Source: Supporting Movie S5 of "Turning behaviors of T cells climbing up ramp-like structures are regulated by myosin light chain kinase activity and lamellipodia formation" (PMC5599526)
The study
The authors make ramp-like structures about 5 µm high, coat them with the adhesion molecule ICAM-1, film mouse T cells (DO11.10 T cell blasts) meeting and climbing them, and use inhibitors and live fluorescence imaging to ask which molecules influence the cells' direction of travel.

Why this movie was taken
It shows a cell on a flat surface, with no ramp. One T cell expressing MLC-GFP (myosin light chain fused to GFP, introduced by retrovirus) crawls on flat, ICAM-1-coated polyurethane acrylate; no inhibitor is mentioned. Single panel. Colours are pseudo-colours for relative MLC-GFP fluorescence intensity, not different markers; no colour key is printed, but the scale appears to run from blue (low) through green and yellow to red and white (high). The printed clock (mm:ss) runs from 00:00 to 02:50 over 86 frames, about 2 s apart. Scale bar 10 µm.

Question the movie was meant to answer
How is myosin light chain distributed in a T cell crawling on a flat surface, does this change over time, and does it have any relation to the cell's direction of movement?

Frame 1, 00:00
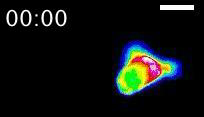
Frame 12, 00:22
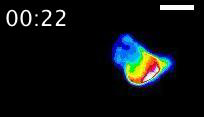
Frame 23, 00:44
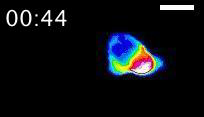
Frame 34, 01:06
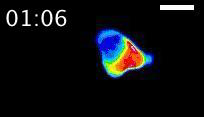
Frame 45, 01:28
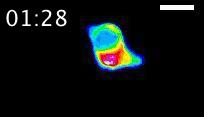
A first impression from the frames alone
The probable nucleus seems to swing into the new front within about 15 s, faster than the cell crawls, as the front is chosen. Seen: a low-MLC dip sits in the rounded lobe at 00:08, stretches toward the upper extension by 00:14, and by 00:22-00:24 the dimmest area lies in the new front while the lobe has refilled with MLC-GFP. By eye against the scale bar, the dim centre shifts about 7-8 µm in about 14 s, roughly 30 µm/min, several times the cell's mean speed of 8-9 µm/min. The myosin-rich region moves much less relative to the substrate. Inference: if the dip is the nucleus, this turn involves repositioning the nucleus past a nearly stationary contractile body, and part of the apparent myosin relocation could be the nucleus displacing cytoplasm. A thin new front spreading while the lobe fills with cytoplasm could look the same. The timing matters because it asks whether the nucleus follows the chosen front or takes part in choosing it.

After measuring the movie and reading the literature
Probable T-cell nucleus shifts into new front
In one turn of one crawling T cell, a dim spot that is probably (but not proven to be) the nucleus leaves a shrinking lobe and ends up in a new front that had already begun to form; four other turns we could compare showed no such fast shift.

What is missing comes first: there is no nuclear dye or volume marker, so the dim spot cannot be proven to be the nucleus, and the fast shift was seen in one of five turns compared.

At the start the T cell has a rounded lower lobe holding a dim spot, a small upper extension and a tail. Over twenty seconds the extension becomes the front, the lobe shrinks, and the dimmest zone is found in the front.

The end-to-end number holds. Along a lobe-to-front line the trough is at 6.1 µm at 00:08 and 15.0 µm at 00:24, about 33 µm/min if it is one object; 200 jittered lines agree. The cell centroid moves 2.1 µm and the bright myosin 1.4 µm.

The smooth swing does not hold. Two troughs coexist at 00:12-00:14, almost none is left at 00:18, and one appears 4 µm further on at 00:20. That could be an elongated nucleus passing the cell's waist, or one dip fading while a thin new front looks dim. The dip is one or two colour bins deep. Using 00:38, when the front dip is closed again, gives about 17 µm/min, twice the cell's speed.

The lobe did not simply refill: its mean barely changed while its area fell from 55 to 38 µm². The front nearly doubled in area without more summed signal. Both fit GFP-poor volume moving in, but a spreading sheet would do for the front, and whole-cell signal also fell.

Other evidence is mixed. For a nucleus: a rimmed dark disc in the front from about 00:26, and a like disc later. Against the special speed: in later stretches of this movie spanning three marked turns the dip travels at about cell speed, and in Movie S2 a disc stretches into the new direction but myosin moves as far. Dip size was not constant, and template tracking failed during the event itself.

On timing, the extension exists in the first frame and is growing by 00:08-00:12. The nucleus, if that is what it is, followed or moved with the front; two-second frames do not settle the exact order, and the cause is untested.

The paper prints both end states in Fig. 5E and explains the turn by one-sided myosin; I found no passage on the nucleus. Forward nuclei are usual in amoeboid leukocytes, and in Dictyostelium the nucleus points to the expanding front. What remains is one unlabelled event.

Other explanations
1. Two different things: a lobe dip fading as the lobe retracts, plus a new front that is dim because thin (30%). For: two minima at f7-8, none at f10, ruffle-like dim front at f11-13, and no similar fast shift in 4 other turns. Against: the rimmed disc from f14 and its persistence. A mixture is plausible, thin front dominating f9-13 and nucleus settled by about f14-20, making 17 µm/min likelier than 33.
2. Focus, lamp or display change (7%). For: signal falls at f1-4 and jumps at f24. Against: front dims while lobe and body do not at f5-13; shape changes are real.
3. Nucleus takes part in choosing the front (3%). Against: the extension exists at f1 and is growing by f5-7. Not excluded formally at 2 s sampling.
4. Myosin relocation is only nuclear displacement of cytoplasm: untestable here. The bright pool intensifies and saturates by f16-19, which displacement alone need not give.

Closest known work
Nearest opened: PMC5599526 (the source) for the event, and PMC9179490 for the biology. Left as new: only the in-between frames of one turn, with a speed for a dim zone that is probably the nucleus.
- PMC5599526 (opened): same cell and turn, Fig. 5E; explained by myosin, nucleus not mentioned in passages read.
- PMC9179490 (opened passages): Dictyostelium keeps the nucleus toward the expanding front; in turns around pillars the centrosome relocates while the nucleus stays relatively unchanged in the cell. Differs: other cell, labelled organelles, and there the nucleus is not the part that moves.
- PMC12307229 (opened passages): leukocytes usually place the nucleus forward as a pore gauge; dendritic cells revert often to nucleus-first. Differs: confinement. It cites the 2019 Nature nuclear-positioning paper, which could not be opened.
- PMC2276041 (opened passages): the T cell main body holds the nucleus, uropod behind; no turning kinetics in passages read.
- PMC3777879 (opened passages): myosin IIA around and behind the T cell nucleus in transmigration. Differs: a barrier, not a turn.
- PMC5614560 (opened passages): pseudopods associated with turning in neutrophil-like cells; no nuclear tracking in passages read.

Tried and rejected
Disc-template and Laplacian trackers jumped to cell edges in f5-13, so they neither confirm nor measure the shift; the 8 px template looks usable for the later stretches by eye only. Closed-basin fits worked only at f3, f20, f54. Dip tracking in S2 failed at f22-30, where the disc opens to background. Summed signal as a volume test is only suggestive. A choosing role for the nucleus is not supported by the timing.

